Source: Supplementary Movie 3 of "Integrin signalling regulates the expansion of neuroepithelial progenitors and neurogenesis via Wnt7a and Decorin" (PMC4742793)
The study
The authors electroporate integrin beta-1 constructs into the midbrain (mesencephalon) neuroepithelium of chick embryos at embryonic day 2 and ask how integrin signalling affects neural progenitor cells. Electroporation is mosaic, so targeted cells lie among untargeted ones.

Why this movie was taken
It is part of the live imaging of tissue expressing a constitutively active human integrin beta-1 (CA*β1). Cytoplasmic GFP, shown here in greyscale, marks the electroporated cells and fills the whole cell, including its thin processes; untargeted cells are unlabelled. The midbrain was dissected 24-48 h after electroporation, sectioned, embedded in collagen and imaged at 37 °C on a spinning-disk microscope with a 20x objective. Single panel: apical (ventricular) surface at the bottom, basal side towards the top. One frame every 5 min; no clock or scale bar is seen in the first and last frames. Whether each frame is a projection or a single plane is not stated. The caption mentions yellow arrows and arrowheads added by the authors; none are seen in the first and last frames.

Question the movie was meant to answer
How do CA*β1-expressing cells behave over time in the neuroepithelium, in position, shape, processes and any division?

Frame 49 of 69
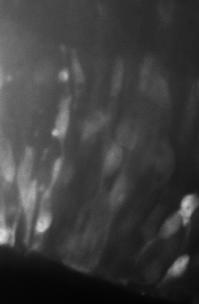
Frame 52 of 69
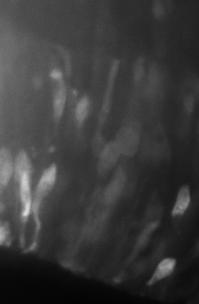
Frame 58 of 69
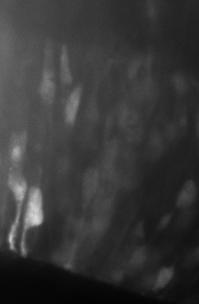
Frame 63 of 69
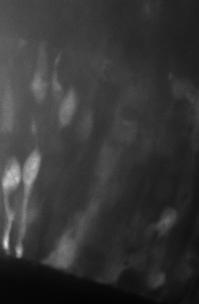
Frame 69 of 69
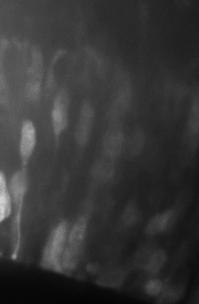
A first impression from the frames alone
The 'separate oval' may be one of the marked daughters, and the curved basal strand may be its process. Seen: at frames 49-51 the two stacked swellings give way to two bodies of similar brightness lying side by side. One is the body the notes call a separate oval. At frame 52 small dots lie between this oval and the curved basal strand, and in frames 65-69 the hooked strand lies almost directly basal to it. Inference: the strand that the notes call the upper daughter could be the oval's basal process. The real sisters would then be the basal body, which loses its visible apical stalk, and the oval, which shows an apical taper. This would revise the lineage and suggest that the sisters differ in apical attachment. It remains uncertain because three profiles overlap in depth.

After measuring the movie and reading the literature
The 'separate oval' is a neighbour, not a sister
In this movie of embryonic chick brain cells, the oval suspected of being one of two newborn sister cells was already present as a third, dimmer cell beside both sisters in the frames just before, so it is most likely a neighbour that came into focus.

Two tests this claim needs could not be run: a z-stack through the overlap, and a lineage or fate marker. What follows rests on one event in one two-dimensional movie.

The question is whether the authors' two marked sisters were followed correctly after frame 49, or whether the 'separate oval' is the real second sister and the curved basal strand its process. The static appearance is as described: two bodies side by side at frame 51, dots between oval and strand at 52, a hooked strand just basal to the oval late on.

The transition is not. In 7 of 7 frames from 44 to 50 there are three labelled profiles at once: upper swelling or strand, lower swelling, and a dimmer body to the right. From frame 50 to 51 the dim body is the oval's best match in both directions (NCC 0.85), and its old position is left empty; the lower swelling is matched separately (0.94). The dim body of frames 46 and 47 matches the one at 50 at 0.92. The oval is therefore best read as a third cell, present while both marked swellings were still visible.

Several measurements cut against confidence. Single-step matches through 47-50 are tied or land elsewhere, because a second dim body overlaps. Its path before frame 46 is less secure, with a gap at 45. Choosing the other dim body would not help the first reader's version, as neither is a marked swelling. Integrated signal rises, so a change of depth is inferred, not shown.

The strand is less settled. In frames 44-47 it lies in line with the lower marked swelling, but its own match across 50-51 is poor (0.59). It could therefore be the neighbour's process (about 8%). Against that, the oval's tip stays 9-16 px to the right of the strand foot in 18 of 18 frames from 52, and never merges with it, although the axial gap shrinks. The oval's own basal process was not demonstrated: the faint line at x98 does not move with it.

The supposed difference in apical attachment is untested: the basal body dims while its stalk fades, and the thread measurement was contaminated.

The paper's Fig. 3b ends with both bodies in one column and reports both daughters with processes; Supplementary Figs 4 and 5 show fixed tissue only. The other four movies cannot replicate a single lineage. The finding is most likely mistaken identity between overlapping cells, and gives no support for a revised lineage.

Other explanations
(1) First reader's version: the oval is a daughter and the strand its basal process. About 3%. For: dots between them at 52-60; axial gap falls to 3-15 px in 62-69. Against: in 7 of 7 frames before the change the dim body is present as well as both marked swellings, and it, not a swelling, matches the oval.
(2) The oval is a neighbour, but the strand seen after about frame 50 is the neighbour's basal process rather than the upper daughter. About 8%. For: dots, and the strand's weak link across 50-51 (NCC 0.59, nominal 0.26). Against: tip-to-foot lateral offset of 9-16 px in 18 of 18 frames; the oval's tip lies right of its own centre in 11 of 11 frames from 53 to 63, leaning away from the strand. A bent link out of plane cannot be excluded.
(3) Loss of the basal body's apical stalk, hence sisters differing in apical attachment. Untested: the thread measure was contaminated by neighbouring cells, and the body dims at the same time (peak 47 at frame 51, about 30 at 54), so fading or focus explains it equally well.
(4) Dots as debris. Plausible, not shown: bright round particles appear nearby in 48-53.

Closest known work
Nearest: PMC4742793 (opened, source): the same two sisters, reported to re-extend processes; it does not discuss the oval or the later frames.
PMC5653239 (opened, selected passages): apical detachment of newborn neurons imaged live in chick; the same kind of outcome as the proposed apical loss, not this lineage.
PMC5945229 (opened, selected passages): Notch/Mib1 and loss of apical attachment; different evidence.
PMC5356445 (opened, selected passages): zebrafish non-apical progenitors that keep or lose apical attachment around division; different species and question.
PMC7252506 (abstract only): apical abscission in chick.
Five searches. Nothing is left as new: the proposed revision fails on the pixels.

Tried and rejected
Nearest-peak tracking of the lower body breaks off after frame 51, where it dims and beads; not used. Frame-by-frame patch matching of the dim body through 47-50 failed or tied; replaced by skip matches, and the failure is reported. Test for the dim body's own basal thread and for apical threads under the basal body and oval: inconclusive, contaminated by neighbours; an apical tail under the oval shows at 54, 68 and 69 only (3.7-5.0 units). Integrated intensity not conserved. Drift, sharpness and frame differences show no splice or repeated frame at 49-51.

